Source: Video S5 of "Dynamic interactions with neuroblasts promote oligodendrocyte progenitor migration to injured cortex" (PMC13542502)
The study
The authors examine how progenitor cells born in the neonatal mouse ventricular-subventricular zone (V-SVZ) migrate, using cortical injury, brain-slice imaging and V-SVZ explants in Matrigel, and look at the contacts between migrating cells.

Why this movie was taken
To follow junction-associated signals in cells migrating out of a V-SVZ explant from R26R-PHA7-EGFP;Nestin-Cre mice. Green is PHA7-EGFP, GFP-tagged Plekha7, an adherens junction component, expressed in Nestin-derived lineages (including neuroblasts and oligodendrocyte progenitors); no marker here tells these cell types apart. The grey image appears to be transmitted light. Both panels show the same field: left, with one cell pair overlaid in semi-transparent yellow and red; right, without overlay. Asterisks mark intracellular puncta (labelled by the authors as centrosomes within swellings), as distinct from signals at cell contacts. No treatment is stated. One image every 30 min, printed clock 0 to 210 min, about 8 distinct time points. Scale bar 10 µm.

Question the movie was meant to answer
How do PHA7-EGFP signals at the contact between two migrating cells behave over time, in relation to the cells' movements?

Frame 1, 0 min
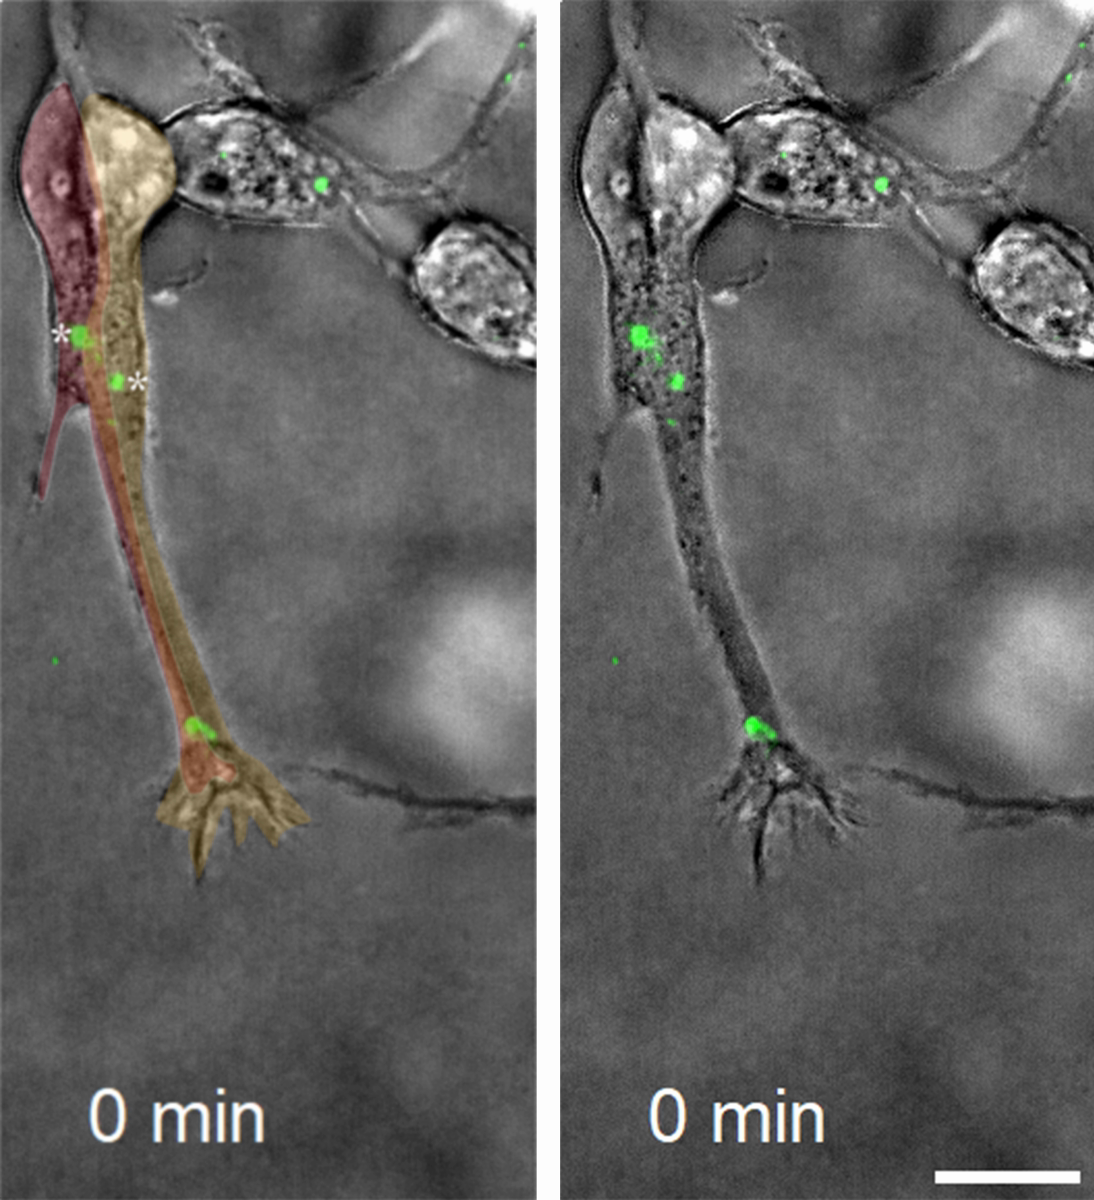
Two progenitors that have left the V-SVZ explant are migrating side by side through Matrigel, their cell bodies pressed together and their leading processes bundled. In migrating neuroblasts generally, movement is saltatory: the leading process extends, a swelling containing the centrosome forms ahead of the nucleus, and the soma then jumps forward. Cadherin-based adherens junctions can hold such cells together while they slide past or pull on one another. In epithelia, Plekha7 joins the cadherin–p120-catenin complex at these junctions (PMC2924883); it was reported to anchor microtubule minus ends there, but a later knockout study found that role to depend on paracingulin instead (PMC10184829). PHA7-EGFP therefore reports where junctional protein gathers, though not adhesive strength or force.

Both cells now look poised partway through this cycle. Each has a long process ahead of a rounded soma and a bright asterisked punctum in the swelling about 10 µm in front of it, assigned to the centrosome. The yellow cell's process ends in a splayed growth cone, on which the red cell's tip lies; the red cell also has a short side branch. A separate PHA7-EGFP cluster sits where the two processes meet just behind the growth cone, probably a distal junction, while fainter spots near the swellings could be contacts or intracellular pools. The test is whether the contact signals hold, shift or disperse as the somata advance.

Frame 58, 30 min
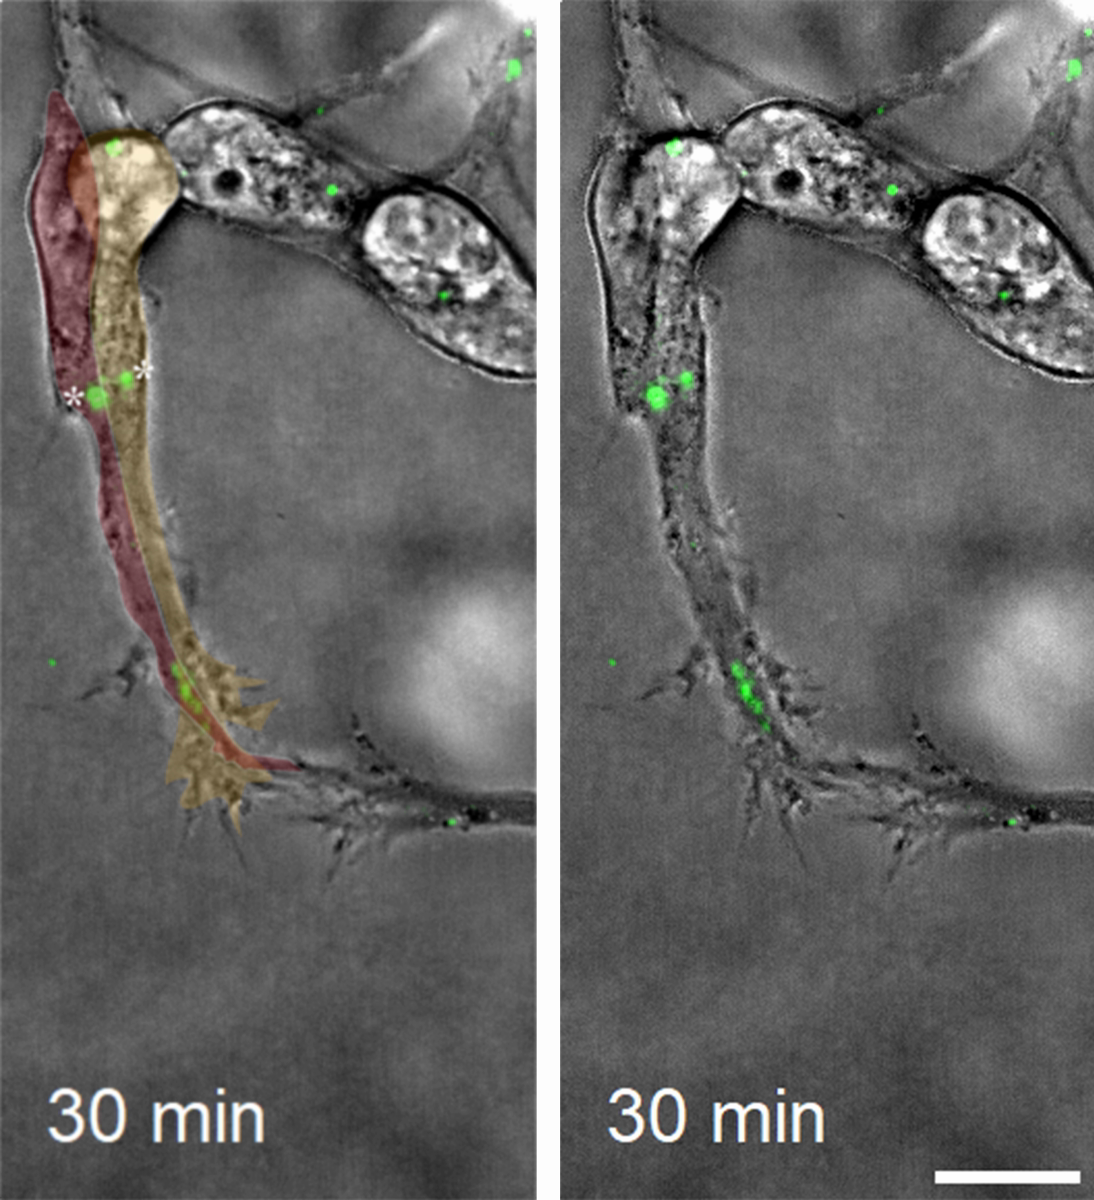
The red cell is preparing its next advance: its centrosome-associated punctum has moved about 4 µm forward, drawing level with the yellow cell's nearly stationary one, while its soma elongates without clearly jumping. The yellow soma has crept forward about 2–3 µm, shortening its distance to its own centrosome. The red cell has lost its side branch, and its leading tip now passes the yellow growth cone and bends toward another cell's process, while the yellow cone has pulled back slightly and sprouted protrusions along its shaft.

The distal contact persists but is remodelled: the compact PHA7-EGFP cluster has become a row of puncta about 4–5 µm long along the shared border. The junction has probably lengthened as the processes slide past each other, though splitting of the cluster or delivery of new protein would look similar. The faint spots near the swellings have largely gone, suggesting short-lived contacts or vesicles. A new punctum behind the yellow nucleus could be a rear contact or an internal pool.

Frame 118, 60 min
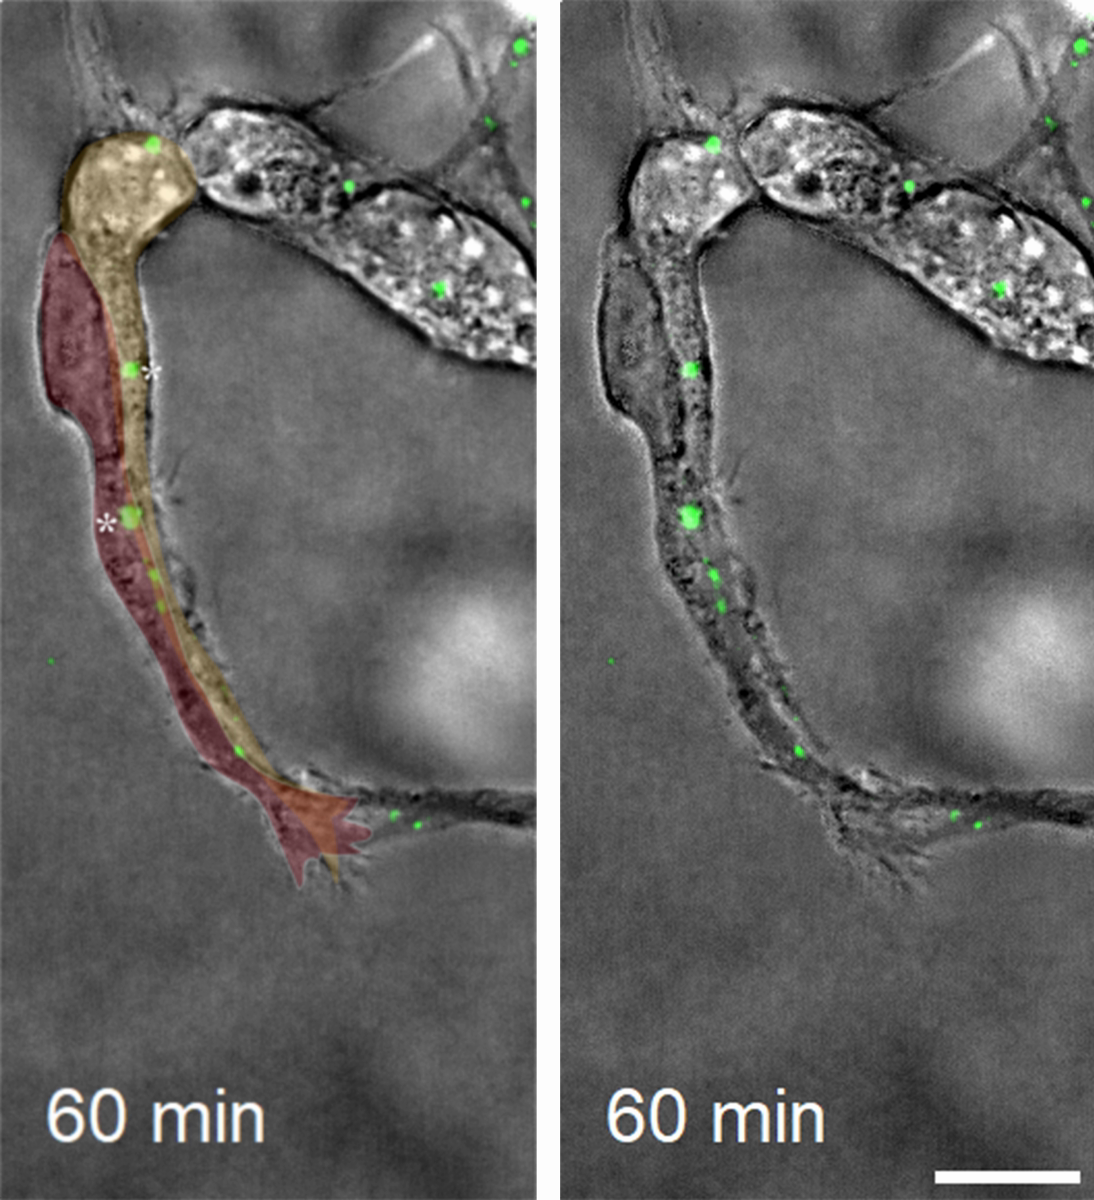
The red cell has made its jump while the yellow cell holds still. Its centrosome-associated punctum has moved about 9 µm forward into a widened stretch of process, and its soma has followed, the rear advancing about 10 µm and leaving the yellow soma behind. The red nucleus now lies beside the yellow process, level with the yellow cell's nearly stationary centrosome. The yellow cell may therefore be serving as a track or anchor, though Matrigel adhesion could supply the grip as well. At the front, the red tip has broadened into a splayed growth cone that meets an oncoming process from a third cell, which carries PHA7-EGFP puncta of its own, while the yellow cone has narrowed.

The distal contact did not hold its form: the row of PHA7-EGFP puncta has gone from its former site, and the total contact signal has fallen by roughly 40%. Small puncta now line the shared border 3–6 µm ahead of the red centrosome, with another near the growth cones. The junction has probably redistributed during sliding, but disassembly with new assembly nearer the swelling is equally possible at 30-min intervals. The punctum behind the yellow nucleus persists and has shifted nearly 3 µm toward the cell beside it, which would fit a contact there but could also be an internal pool.

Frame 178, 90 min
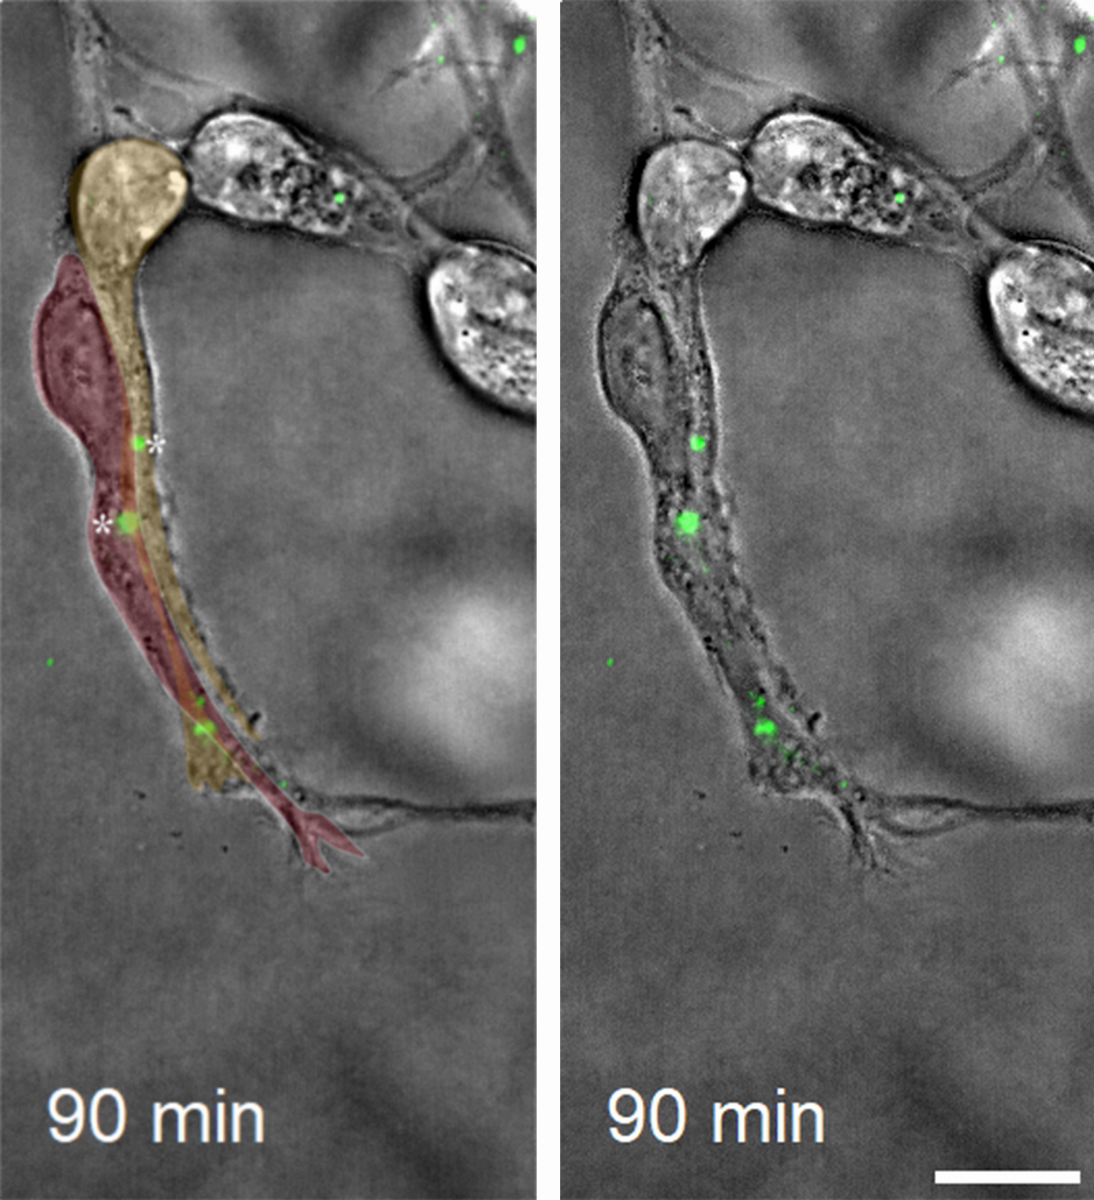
The pair has traded roles: the yellow cell is now preparing to advance while the red cell pauses. The yellow centrosome-associated punctum has moved about 5 µm forward, but its soma has stayed behind and rounded up, so the gap between them has widened as it did in the red cell before its jump. The red punctum and soma have barely moved, consistent with the rest phase of saltatory migration. The alternation could mean the cells take turns as support, or simply that their cycles are out of phase.

The contact has been rebuilt near the front. The puncta just ahead of the red centrosome have almost vanished, and a brighter PHA7-EGFP cluster sits about 15 µm ahead of it, where the processes cross at the base of the yellow growth cone. That cone now splays on the opposite side of the red process and lies further back, while the red tip has narrowed into a fork. Junctional protein has probably assembled anew or merged at this crossing, perhaps giving the yellow cell a distal hold. The punctum behind the yellow nucleus has gone, so that site was short-lived or left focus.

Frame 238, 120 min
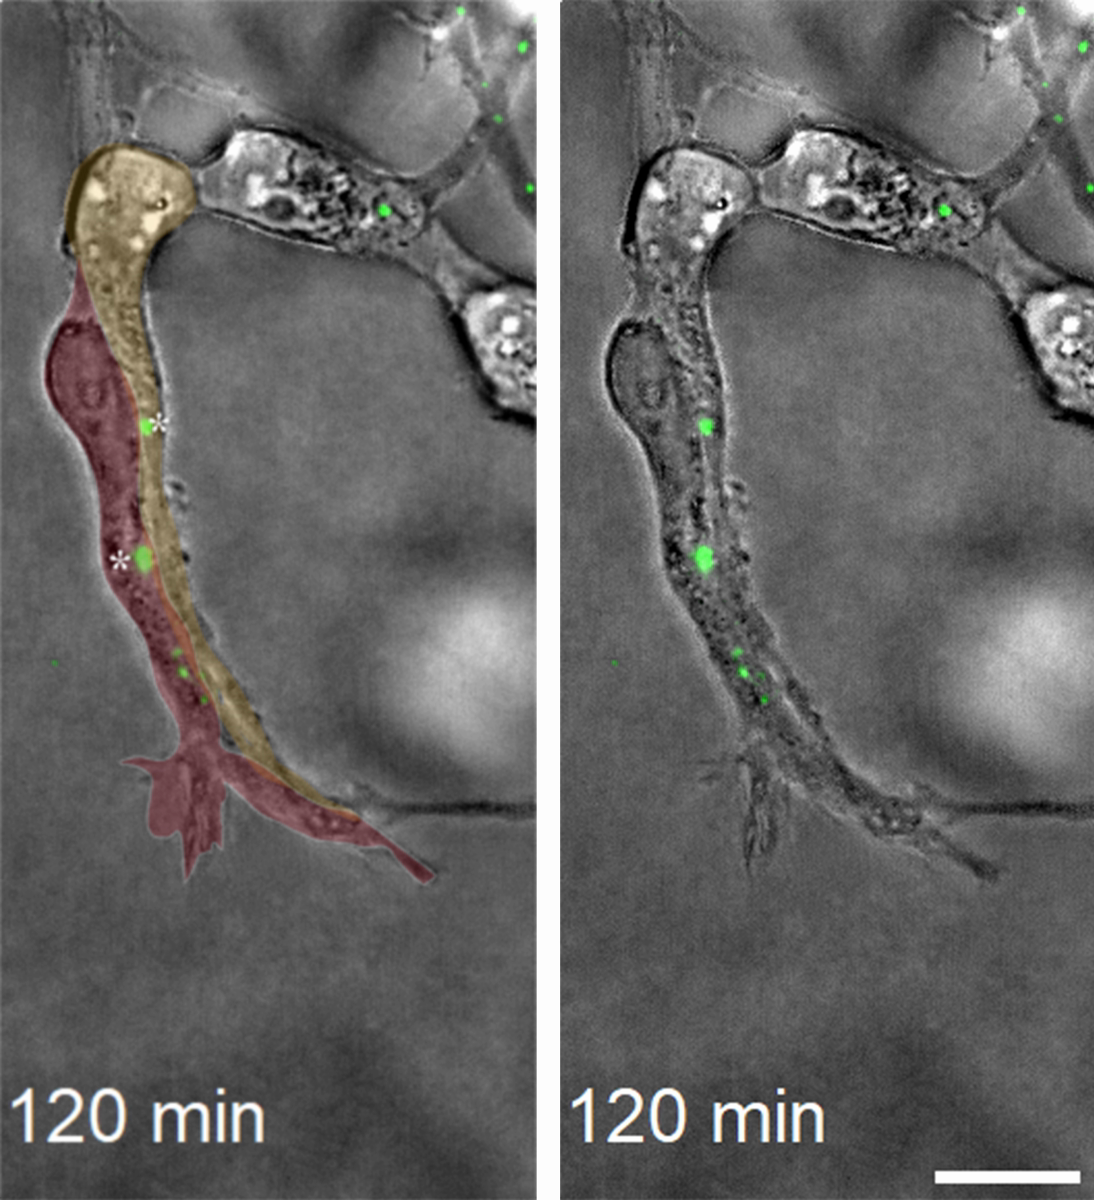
The yellow cell is loading for its jump but has not made it. Its rounded soma has become a funnel, with granular cytoplasm pushing into the process base, while the rear edge barely moves and its centrosome-associated punctum slips back about 1 µm. The red cell starts a new advance: its punctum moves nearly 3 µm forward and its nucleus about 2 µm, leaving a thin tail against the yellow soma. The cells' cycles therefore overlap, which weakens strict turn-taking.

The rebuilt contact was also short-lived. The bright PHA7-EGFP cluster has given way to a few dimmer puncta about 4 µm further back, some 8 µm ahead of the red centrosome. The junction has probably broken up and partly reassembled, though rearward flow of puncta would look similar.

At the front, the red process now forks into a splayed branch and a long tip, with the yellow process extended beside that tip. This splay occupies nearly the site assigned to the yellow cone at 90 min, so its ownership, and the crossing I inferred there, are uncertain.

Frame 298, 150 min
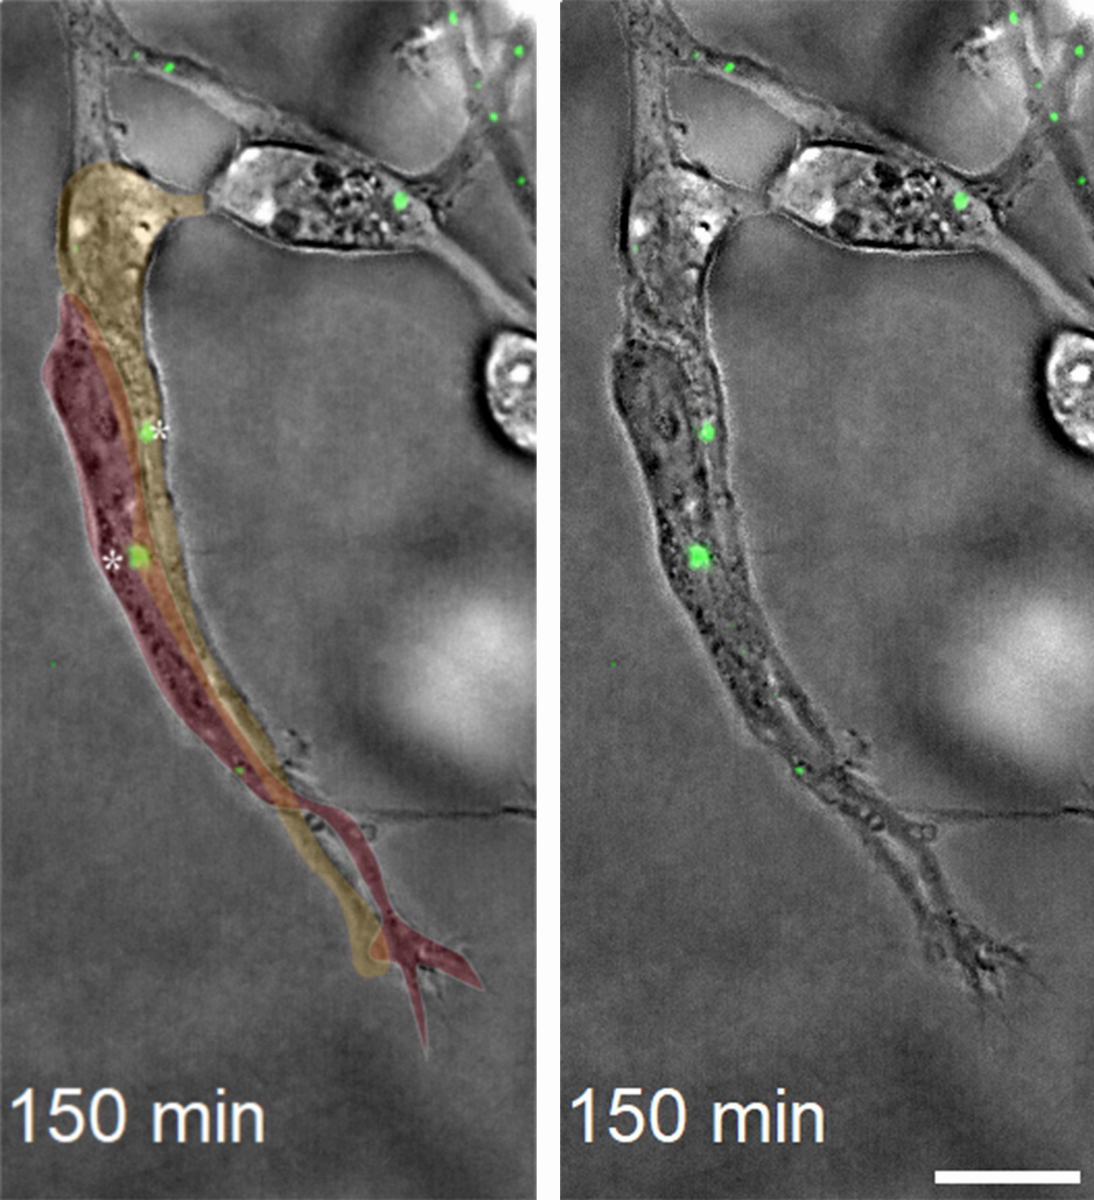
Both cells are now investing in their leading ends: the two processes have extended about 7–9 µm past the earlier tip, with filopodia reaching further, while the red cell's splayed branch has retracted. The red cell has probably resolved its fork by keeping the branch nearer its partner, although the two processes part for about 7 µm before meeting again at their tips. Behind this fast advance, the somata only creep. The red nucleus moves about 2 µm toward a stationary centrosome-associated punctum, its cell body slimming as it goes. The yellow soma slides 1–2 µm forward and narrows, still short of a jump. A short stalk now links it to the cell beside its rear, so adhesion there may be delaying it, though that neighbour's slight shift away could also stretch the link.

The few PHA7-EGFP puncta ahead of the red centrosome have almost vanished, leaving one small punctum about 16 µm ahead, just behind where the processes part. The contact signal is down to about a quarter of its level 30 min earlier, while both centrosome-associated puncta keep their brightness, so bleaching alone does not explain the loss. Joint extension therefore proceeds with little concentrated junctional protein. Sparse or diffuse adhesions could suffice, or the processes may simply follow the same path. A faint spot near the yellow cell's rear edge is of uncertain identity.

